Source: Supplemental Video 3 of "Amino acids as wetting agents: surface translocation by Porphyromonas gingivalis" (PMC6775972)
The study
The authors ask how P. gingivalis, a gum-line bacterium historically described as non-motile, behaves when confined between two surfaces. Cells are stabbed through soft (0.3%) agar medium in an anaerobic chamber slide and filmed where the agar meets the glass coverslip. Strains, mutants and other oral bacteria are compared.

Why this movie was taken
It is part of the basic description of strain 381 (fimbriated, no capsule; unmutated and untreated), filmed about 85 h after inoculation. Single panel, phase contrast on an inverted microscope, no fluorescent marker; the bacteria appear as small bright bodies on grey. Scale bar 5 µm. The legend gives a 15 ms interval and 29 frames/s playback. The printed clock runs from 00:00:00:00 to 00:01:29:25, about 90 s; it looks like a video timecode and may be playback time rather than true elapsed time. Which of the two media (BHI or blood agar) was used is not stated.

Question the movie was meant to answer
At this stage, do individual cells change position on the surface or stay in place, and if they move, in what manner?

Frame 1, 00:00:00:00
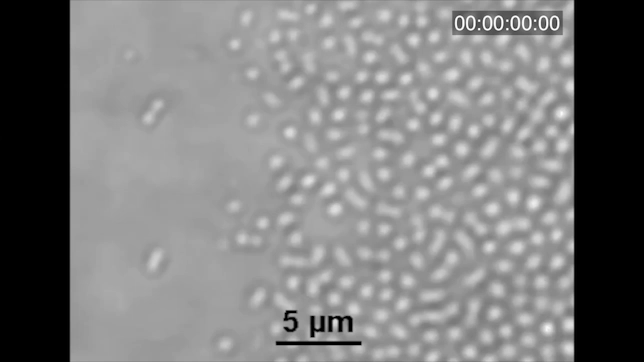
This is the edge of a *Porphyromonas gingivalis* population spreading, or having grown, between soft agar and glass. The species is a short-rod anaerobe that lives on peptides, which its secreted gingipain proteases cut from host protein. It has no flagella, and its fimbriae are known mainly as adhesins. However, its type IX secretion system, which exports the gingipains, is related to the machinery that drives gliding in other Bacteroidetes, such as *Flavobacterium*. Confinement therefore poses a real question: do cells stay where division leaves them, or do they travel on their own, and if so, singly or together?

At about 85 h, the cells form a crowded but loose layer, mostly one cell deep, with narrow spaces between neighbours and a few larger cell-free patches. Bodies range from round, about 0.8 µm across, to rods of 1.5–2 µm; some round ones may be rods seen end-on. Several are pinched in the middle or joined end to end, probably dividing, so the population still appears to be growing. Orientations are mixed, without aligned rafts. The margin is ragged, and two rods lie several micrometres beyond it. They could have moved there, been carried by fluid or been left at inoculation; a single frame cannot tell.

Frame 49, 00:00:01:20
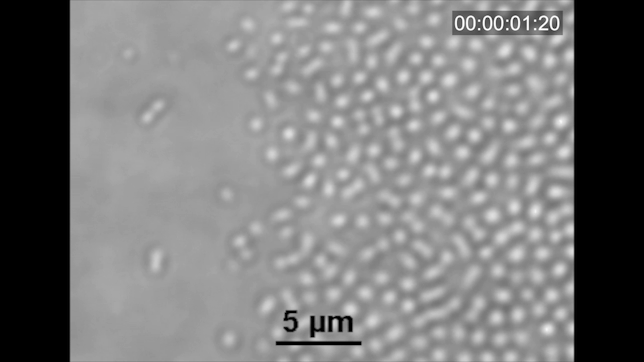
The crowded cells are loosely held and in constant small motion, but they are not yet travelling. Many shift by a fraction of a body length and swivel while keeping roughly the same neighbours. One rod inside the layer turns almost a quarter circle with its centre nearly fixed, a joined-looking pair at the margin swings to a new angle, and a single cell near that pair moves outward by just under 1 µm. Small rearrangements reshape the cell-free patch, but the margin does not advance.

The two outlying rods keep their positions, the lower one only pivoting slightly. Stage drift or bulk flow therefore cannot explain the layer's motion; these two are probably stuck to the glass, whereas most layer cells sit in a thin fluid film. Growth is far too slow to act within a second or two. Thermal jostling of micrometre-sized bodies confined by neighbours could account for these steps, so active motility is neither shown nor excluded.

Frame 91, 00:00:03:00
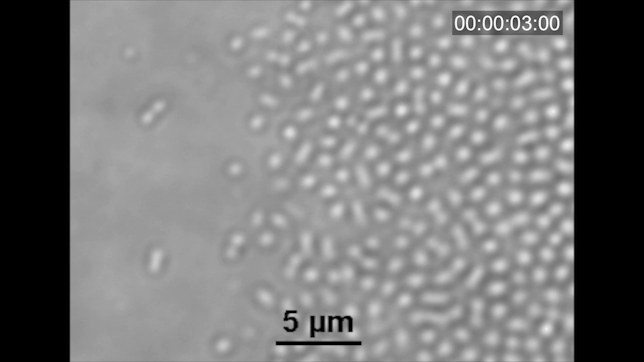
Loosely held cells keep jostling and begin to slip past one another, but the population still does not travel in a shared direction. The single margin cell that had stepped outward does not continue outward: it goes about 1.5 µm along the edge, ending slightly nearer the layer and in sharper focus. One neighbour of the joined pair edges outward by roughly 1 µm as the pair itself swings again. Behind them, a bent chain comes apart into separate rods beside the cell-free patch, so some apparent chains are just touching cells, not unfinished divisions.

Deeper in, one body appears dim and round, then rod-shaped, then turns nearly a quarter circle almost in place, supporting the idea that some round cells are tilted rods. Nearby, a two-lobed body barely moves.

Steps that change direction are what thermal motion in a thin fluid film would produce; weak, uncoordinated motor activity is not excluded. The two outlying rods remain fixed, probably by adhesion.

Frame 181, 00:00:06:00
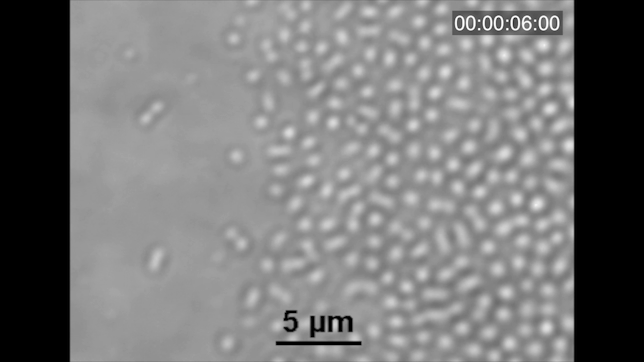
The cells keep changing places without a common direction, and the layer behaves like a crowded two-dimensional fluid. Neighbours close the cell-free patch behind the margin while another gap opens a few cell lengths along, so space is redistributed without the front gaining ground. The single margin cell wanders slightly inward, then moves about 0.7 µm along the edge. The joined pair swings through roughly 100° while its centre hardly shifts; its lobes stay together throughout, which favours an unfinished division over chance contact.

Mobility is uneven. A few bright bodies inside the layer hold position as their neighbours move, perhaps attached to the glass, and a bent chain about 3 µm long persists in the packed region. The outlying rods still do not travel.

Freely diffusing cells this size could move or turn at least as much in this time, even if the clock overstates it. Thermal motion restrained by crowding and adhesion therefore remains sufficient, without excluding weak motility.

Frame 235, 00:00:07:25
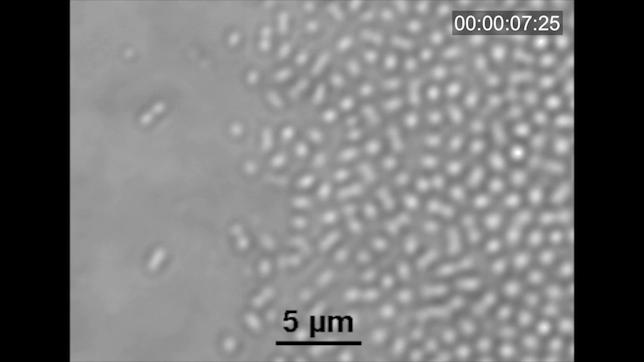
The margin cells keep trading places without gaining ground. The single cell that led the edge drifts about 1 µm back toward the layer, while a neighbour slightly farther along the edge moves out by nearly 1.5 µm to take the forward position. Between them and the joined pair, cells shift inward and leave a notch, so local advances are offset by retreats. The pair swings one way and then back with its centre almost fixed, a reversal more like random rotation than a steady rotary drive.

Deeper in, two rods lying side by side keep that arrangement at first, then lose it, so alignment here is brief contact, not a cohesive raft. Another body alternates between an elongated shape and a bright point at nearly the same spot, strengthening the view that rods tip upright; brightness therefore should not be read as a sign of attachment.

The outliers remain fixed. Thermal motion still suffices; weak undirected motility cannot be excluded.

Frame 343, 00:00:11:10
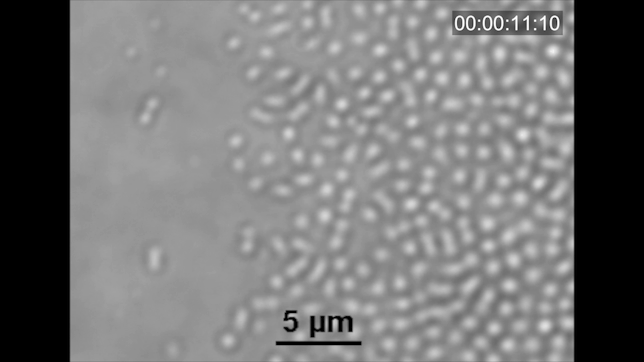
The loosely held cells keep reshuffling without net spread, while scattered cells act as fixed points. The forward margin cell slips about 0.7 µm along the edge and then stays there, and two other edge cells hardly shift as their neighbours change places. The joined pair ends about half a micrometre inward, again at a new angle.

The upper outlying rod swings back and forth by up to about 40°. Its end nearer the layer sweeps through the arc while the far end stays within about 0.1 µm of its place. This fits a cell tethered at or near one pole, probably through fimbriae or other adhesins, and turned by thermal motion; a motor turning it steadily would not keep reversing.

In the packed region, rods come to lie side by side and stay so for about a second by the clock, near a persistent bent chain. Packing may thus prolong alignment, but these rods do not move off together. Faint bodies beyond the margin may be cells or debris out of focus. Undirected motion limited by adhesion and crowding still suffices; weak motility is not ruled out.

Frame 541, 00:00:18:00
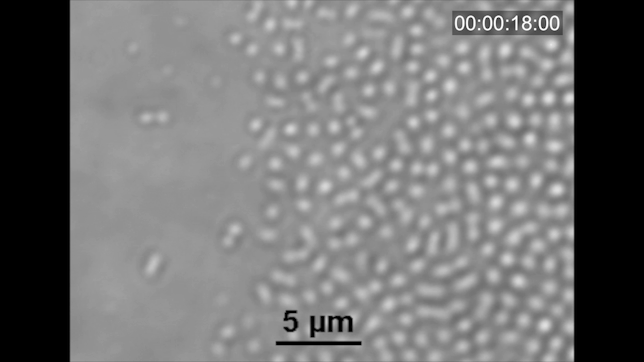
The outlying cells show the clearest biology here: they are held to the surface but free to pivot. The upper one, now distinctly two-lobed and possibly dividing, swings through about 65° while one lobe stays put and the other sweeps round, as before, so a contact at or near one pole remains the likely hold. The turn stalls and briefly reverses, and the lower outlier rocks back and forth, so neither behaves like a steadily driven rotor.

At the margin, what appears to be the same joined pair moves inward, then outward by nearly 2 µm, ending isolated about 1 µm ahead of where it began. Edge cells above it fall back, so the front gains nothing overall.

Deeper in, a side-by-side group of rods and the bent chain persist in place as neighbours reshuffle, suggesting crowding or adhesion stabilises local alignment. It still does not become collective travel. Thermal motion remains sufficient, with weak motility not excluded.

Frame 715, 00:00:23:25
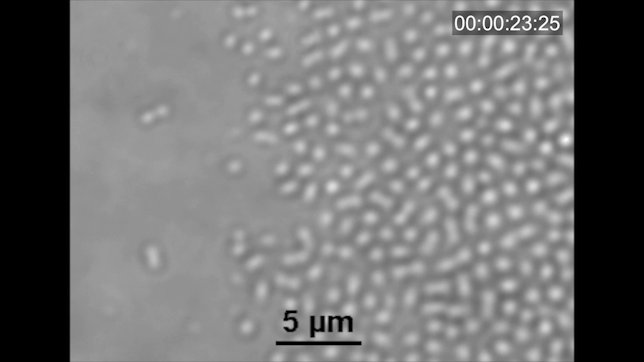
The margin loosens into stationary and moving cells, so its outline changes without a net advance. Between the forward joined pair and the cells farther along the edge, neighbours slip aside within about a second, leaving a notch 2–3 µm deep that persists. A hooked chain beside the notch keeps its place and shape while its surroundings change, so it is probably held to the glass. The joined pair also stays forward, swinging through more than 90° while its centre shifts by about half a micrometre.

What appears to be one edge cell first falls back, then moves roughly 1.2 µm outward in two steps. This is its most directed movement here, but too short to show propulsion.

Deeper in, gaps open and close within about a second, and the long bent chain breaks up or straightens, so local order is temporary. The upper outlier rocks about one nearly fixed lobe, supporting a polar tether; the lower one turns about 45°. Thermal motion with patchy adhesion remains sufficient, without excluding weak motility.

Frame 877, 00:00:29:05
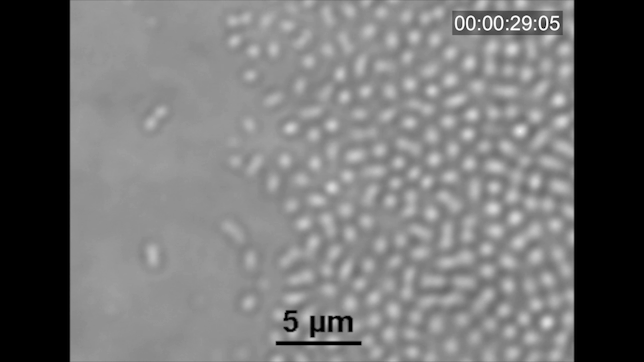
The cells now separate into fixed and mobile members within the same crowd. At least three round bodies just behind the edge hold their positions throughout while neighbours slip around them and orientations change, so adhesion is cell by cell, not a property of the layer. They may be rods attached upright.

The hooked chain beside the notch, by contrast, loses its shape within about two seconds, so I was probably wrong to call it glass-bound. Cells refill about 1 µm of the notch, without the front advancing overall. The forward joined pair turns through many angles and ends less than 1 µm away, now looking more like a single rod. A nearby edge cell wanders and returns.

The upper outlier swings to a new angle, reverses and overshoots, but its hold is no longer a fixed point. Around 27:00 the lobe that had served as pivot slips about 0.4 µm outward and comes back within about a second, then shifts again near the end, by roughly half a micrometre. The polar contact is therefore stretching or being remade, as a loose adhesin tether would. Deeper in, rows of rods form and dissolve without moving off together. Thermal motion with patchy adhesion still suffices; weak motility remains possible.

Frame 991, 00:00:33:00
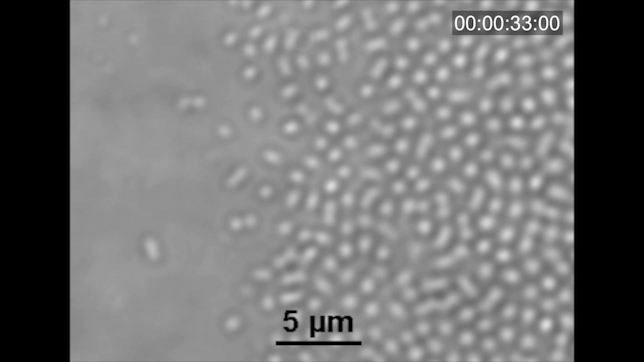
The upper outlying cell breaks its hold on the surface and shifts as a whole for the first time. Until about 31:20 it mainly pivots near its usual place; its centre then goes roughly 2 µm toward the layer in little over a second by the clock, still turning. The two-lobed body stays together, as an unfinished division would. The release supports a weak, reversible contact, probably adhesin-mediated, and shows that its long stillness was attachment.

This is the largest displacement so far, and its steps mostly agree in direction. A bulk current is unlikely: the lower outlier only pivots, and a nearby edge cell goes mainly along the margin and slightly outward. Free diffusion could produce such a run, though it would be on the large side, more so if the clock overstates elapsed time; one brief run cannot distinguish it from propulsion.

The forward pair, which I thought resembled a single rod, is clearly two-lobed again. Three round bodies behind the edge remain fixed as their neighbours reshuffle, without collective advance.

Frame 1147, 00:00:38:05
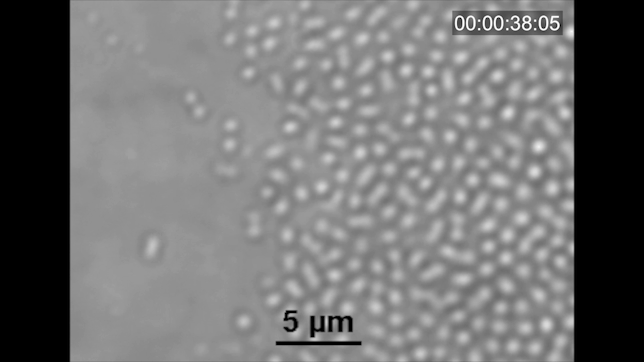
The upper outlying cell appears to have regained a hold on the surface. After its 2 µm run, the two-lobed body stays within about 0.5 µm of its new position for five seconds by the clock, swinging back and forth. Unrestrained diffusion would probably have taken it farther, so release followed by recapture, perhaps by fimbriae, is likely. The run did not continue as sustained propulsion. The lower outlier turns sharply toward the margin and then away again, also without travelling.

At the edge, the forward pair drifts slightly, then shifts about 1 µm inward within the last second, while a nearby rod moves outward and dims, probably tipping or leaving focus. At least three round bodies keep their places as a gap opens behind the margin. Individual cells thus switch between holding and wandering without carrying the front forward; thermal motion with reversible adhesion still suffices, though weak motility remains possible.

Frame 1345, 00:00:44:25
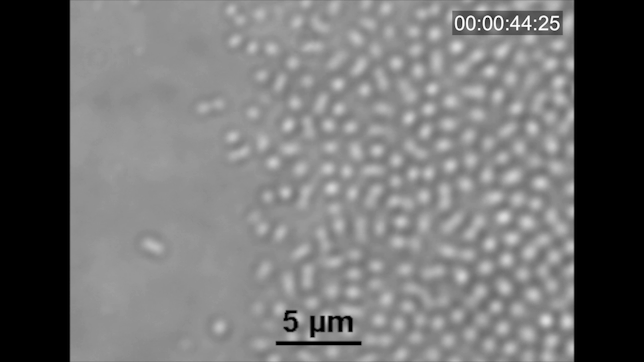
The cells hold the surface only briefly and release one by one, in unrelated directions. The upper outlying pair swings near its site until about 41:15, pivots about its inner lobe, then shifts roughly 1 µm further toward the layer, so its recapture was loose. In the same seconds a single cell ahead of the lower margin drifts about 1.6 µm outward in successive steps. Opposite simultaneous movements rule out a shared current; each run is still short enough for diffusion.

The two rounded bodies I called the forward pair now move apart, to about 2 µm; the outer one wanders back beside a rod. They were therefore separate or just separating, which weakens my reading of a lasting, unfinished division.

The lower outlier turns about 100° in place, with a partial reversal. In the packed region, two round cells stay fixed throughout as neighbours reshuffle, probably attached upright. Cells refill a notch, but the front gains little; weak motility remains possible.

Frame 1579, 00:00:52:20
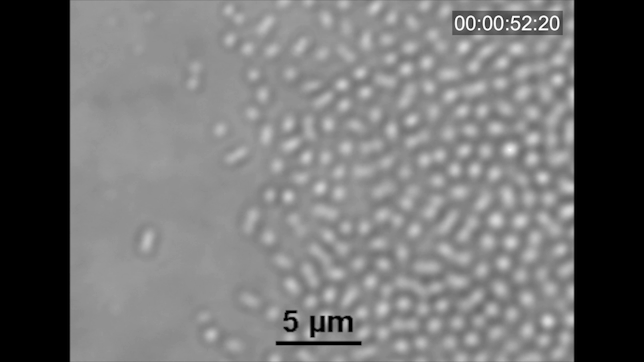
The upper outlying pair lets go again and makes its longest run yet, away from its earlier inward course. It moves irregularly outward by more than 1 µm, pauses until about 50:00, then goes some 2.5 µm along the margin in under three seconds, turning but staying two-lobed. The earlier inward runs therefore did not mean it was returning to the layer. This run is large for diffusion, more so if the clock overstates elapsed time, so weak propulsion is harder to dismiss. Neighbours do not share the run, but they may be attached, so local flow is not fully excluded.

Just behind it, a round cell and a rod hold position for at least six seconds, as do two round cells at the edge, consistent with adhesion cell by cell. The lower outlier rocks, reverses, then turns sharply, shifting about half a micrometre.

Several cells gather ahead of the lower margin while the adjacent edge falls back. Deeper in, bodies brighten briefly, probably as rods tip upright, and neighbours keep reshuffling without collective travel.

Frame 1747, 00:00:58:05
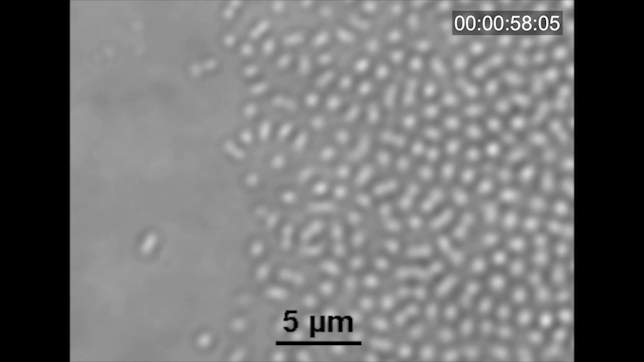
The cells alternate between holding the surface and letting go. The upper outlying pair's run stops: it turns sideways within about a second, then rocks and stays within roughly 1 µm, still two-lobed. Renewed capture is likely, and again nothing sustains the travel, which weakens the case for propulsion.

At the edge, one of two long-fixed round cells lets go at about 57:00 and shifts just over 1 µm outward, while its partner and a bright round cell further in stay put. Even the firmest-looking attachments are therefore reversible. The forward round cell below the margin holds position as its companions disperse or dim. The rod behind the upper pair keeps its place but pivots strongly; its round neighbour appears to drift inward. The lower outlier only rocks.

Cells fill the lower notch by about 1 µm as the projecting rod beside it disappears from its place, smoothing the margin. A gap behind it opens, then rods encircle it without moving together. Thermal motion with reversible adhesion still suffices; weak motility is not excluded.

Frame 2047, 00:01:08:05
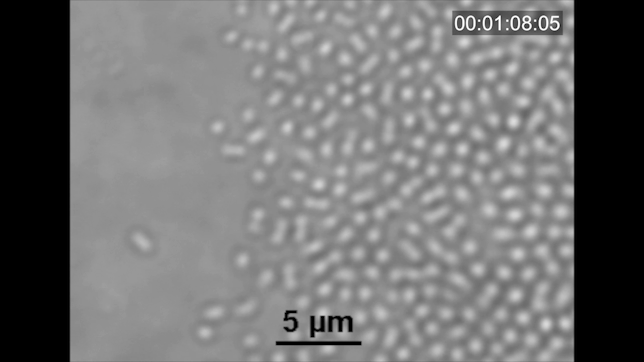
The cells keep exchanging held and free states, and the upper outlying pair gives up its isolated place and rejoins the layer. It is still ahead of the edge but dimmer at 59:25, perhaps lifting slightly from the focal plane, then goes nearly 2 µm inward, turning on the way. By about 01:01:00 it lies among the edge cells, still two-lobed, and stays beside them for the next two seconds. The renewed capture I inferred was brief, and contact with other cells may now retain it. A short, turning run like this is not evidence for propulsion.

The lower outlier swings about 100° by 01:03:05, mostly within two seconds, then keeps a similar angle for five, travelling less than half a micrometre. Adhesion probably permits turning until a second contact steadies the cell.

Farther along, an edge cell steps about 1 µm outward, then only wanders locally, while the rod beside it pivots almost in place. Near the lower forward round cell, still held, a neighbour moves outward by more than 1 µm. Edge cells nearer the rejoined pair later fall back, so the margin gains little.

Deeper in, the ring of rods disperses, a parallel row forms and dissolves, and a gap opens and refills within seconds. Undirected thermal motion with reversible adhesion still suffices; weak motility remains possible.

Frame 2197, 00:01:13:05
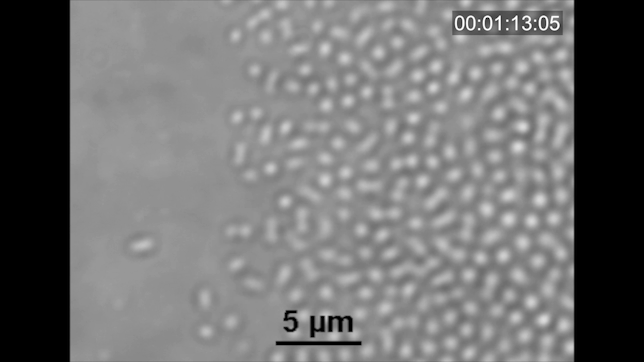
Cells at the margin again move in opposite directions side by side, which argues against flow or a shared push. The forward round cell falls back about 1 µm over several seconds, and the rod beside it turns from crosswise to along the edge almost in place. What appears to be a two-lobed pair farther along moves nearly 2 µm outward from about 01:10:20, then turns roughly 90° within the last second. The single cell next to it hardly shifts, so the outward run is individual. It is still within diffusive reach.

The lower outlier turns about 70° within two seconds, then stays near that angle, repeating the swing-then-hold pattern of an intermittently steadied tether. Near the lower margin, a round cell stays put as its neighbouring rod pivots around it.

Deeper in, two parallel rods and a nearby chain-like row persist for all five seconds while a gap beside them closes and another opens. Packing or cell-to-cell adhesion probably stabilises such groups, but they do not travel. Weak motility remains possible.

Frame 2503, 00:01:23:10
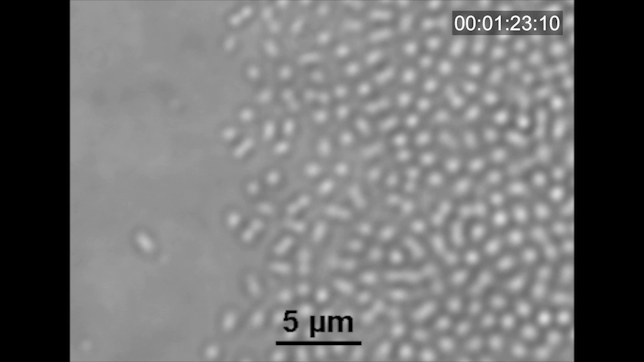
Held cells keep letting go, but none sustains its travel. Below the margin, the forward round cell keeps its place until about 01:18:10, then slips about 1.2 µm along the edge. The rod beside it first pivots near one site, then appears to shift nearly 2 µm in the same general direction after 01:20:00. The shared heading could reflect local flow or contact, but it is not general: a round edge cell near the upper margin stays fixed throughout, and another steps about 1 µm outward, then largely returns.

The lower outlier tilts, holds, swings back and tilts again without travelling, still a rocking tether rather than a steady rotor.

Deeper in, the two parallel rods persist for ten more seconds beside two bright bodies, the lower one looking elongated at the end, probably as it tips over. Neighbours reshuffle around them, so adhesion probably reinforces packing here. Thermal motion with reversible adhesion still suffices; weak motility remains possible.

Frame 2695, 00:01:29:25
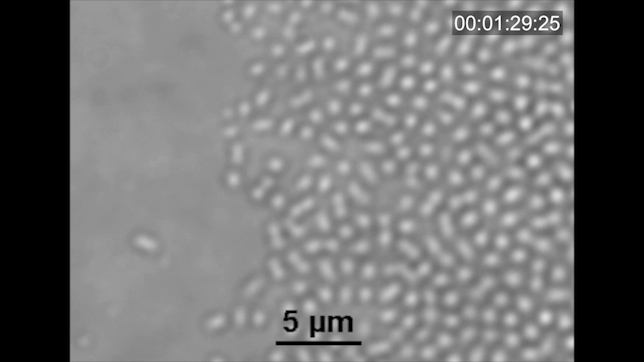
Individual cells change position, but their travel stays local and unsustained to the end. At the edge, a round cell and the two-lobed body beside it shift roughly 2 µm along the margin, mostly between 01:25:15 and 01:27:20, then nearly stop, and the edge they leave recedes. Their shared heading suggests local flow or contact. A round edge cell farther along barely shifts, while the rod beside it turns to lie along the margin and stays there.

The lower outlier turns upright, holds for about three seconds, then swings back past its starting angle, still tethered. Below the margin, a body moves outward by about 0.7 µm, then holds.

Deeper in, the two parallel rods tilt together by about 45° beside the bright bodies and stay adjacent, hinting at cell-to-cell cohesion.

The clock matches 30-frame playback, but the picture of the cells is renewed only about every 0.3 s of it. True elapsed time is therefore unsettled, and so are speeds; displacements and their order are not affected. Thermal motion with reversible adhesion can still account for what is seen, and cell-driven motility is not excluded.

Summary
*P. gingivalis* cells form a loose, roughly single-cell-deep layer between agar and glass, its members alternating between holding and wandering. Early on (00:00–07:25), cells swivel, slip past neighbours and open and close gaps. The upper outlying pair pivots about one lobe, slips at its anchor near 27:00, releases at about 31:20, runs 2 µm, and is held again by 38:05. It later runs about 2.5 µm along the margin (to 52:20), pauses, then moves nearly 2 µm inward and rejoins the edge cells at about 01:01:00. The lower outlier rocks throughout; most of its apparent 1 µm shift is slow drift of the view (about 0.7 µm), and its own net shift is about 0.3 µm. Edge cells step 1–2 µm outward or inward, so the margin reshapes without net advance by 01:29:25. Rods align briefly but never travel as a raft. Pinched cells suggest division, but no division is followed to completion. Across tracked cells, a step is about 0.2 µm per picture, successive steps tend slightly to reverse, and spread grows more slowly than in free diffusion, as expected of caged or tethered cells. Pictures change about every 0.3 s of clock time, and true duration is unsettled.

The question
Yes, individual cells change position, though many stay in place for seconds at a time. They move singly, in short, irregular, stop-and-go steps with frequent swivelling. Neighbours often head opposite ways (44:25, 01:13:05); a few shared headings (01:23:10, 01:29:25) could reflect flow or contact. The upper outlying pair shows displacement best: anchored at 00:00–07:25, moved by 33:00, elsewhere by 58:05, back in the layer after 01:01:00. Companion films bear on the cause. Antibiotic-treated *P. gingivalis* at the same age keeps its pattern almost unchanged over nine clock seconds (correlation about 0.98, against 0.44 here at matched resolution), beads stay within about 0.01 µm, and the non-motile *S. gordonii* is also still. The movement thus appears to depend on live cells in this loose state, which favours a contribution from the cells. It is not decisive, because the beads look stuck and the treated cells are densely packed, so neither shows how a loose passive body would jostle. The authors label this motion super-diffusive and cell-driven; persistence is not evident in the cells tracked here, although jumps over about 0.5 µm between pictures would be missed. Displacement is clear, no sustained or collective advance appears in this window, and the mechanism is unresolved.

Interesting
1. The margin stays sharp although many cells seem mobile. Free diffusion should scatter some into the empty space, so matrix, weak cohesion or the agar–glass gap may retain them; the outlying pair's return to the edge (01:01:00) fits retention by neighbours. Moderately sure of the pattern, unsure of the cause. Test: track edge cells beside inert beads that are visibly loose, with matrix-degrading enzymes or different gap heights.

2. Cells pivot about a point, often near a pole, then release and may be recaptured. In other bacteria on glass, many reversible tethers detach and re-attach, but rarely all at once, so the cell stays put [PMC5491521]. Whole-cell release here suggests only a few contacts. Confident of the pivoting, less of recapture. Test: film FimA and Mfa1 fimbrial mutants, and image labelled fimbriae during release.

3. Most neighbours keep narrow, fairly even gaps despite crowding, while a few rods stay side by side and tilt together (01:29:25). Surface polymers, vesicles or charge could space cells, with local adhesion joining some. Low confidence, because phase halos exaggerate gaps. Test: membrane-dye imaging, altered salt, and lipopolysaccharide or fimbrial mutants.

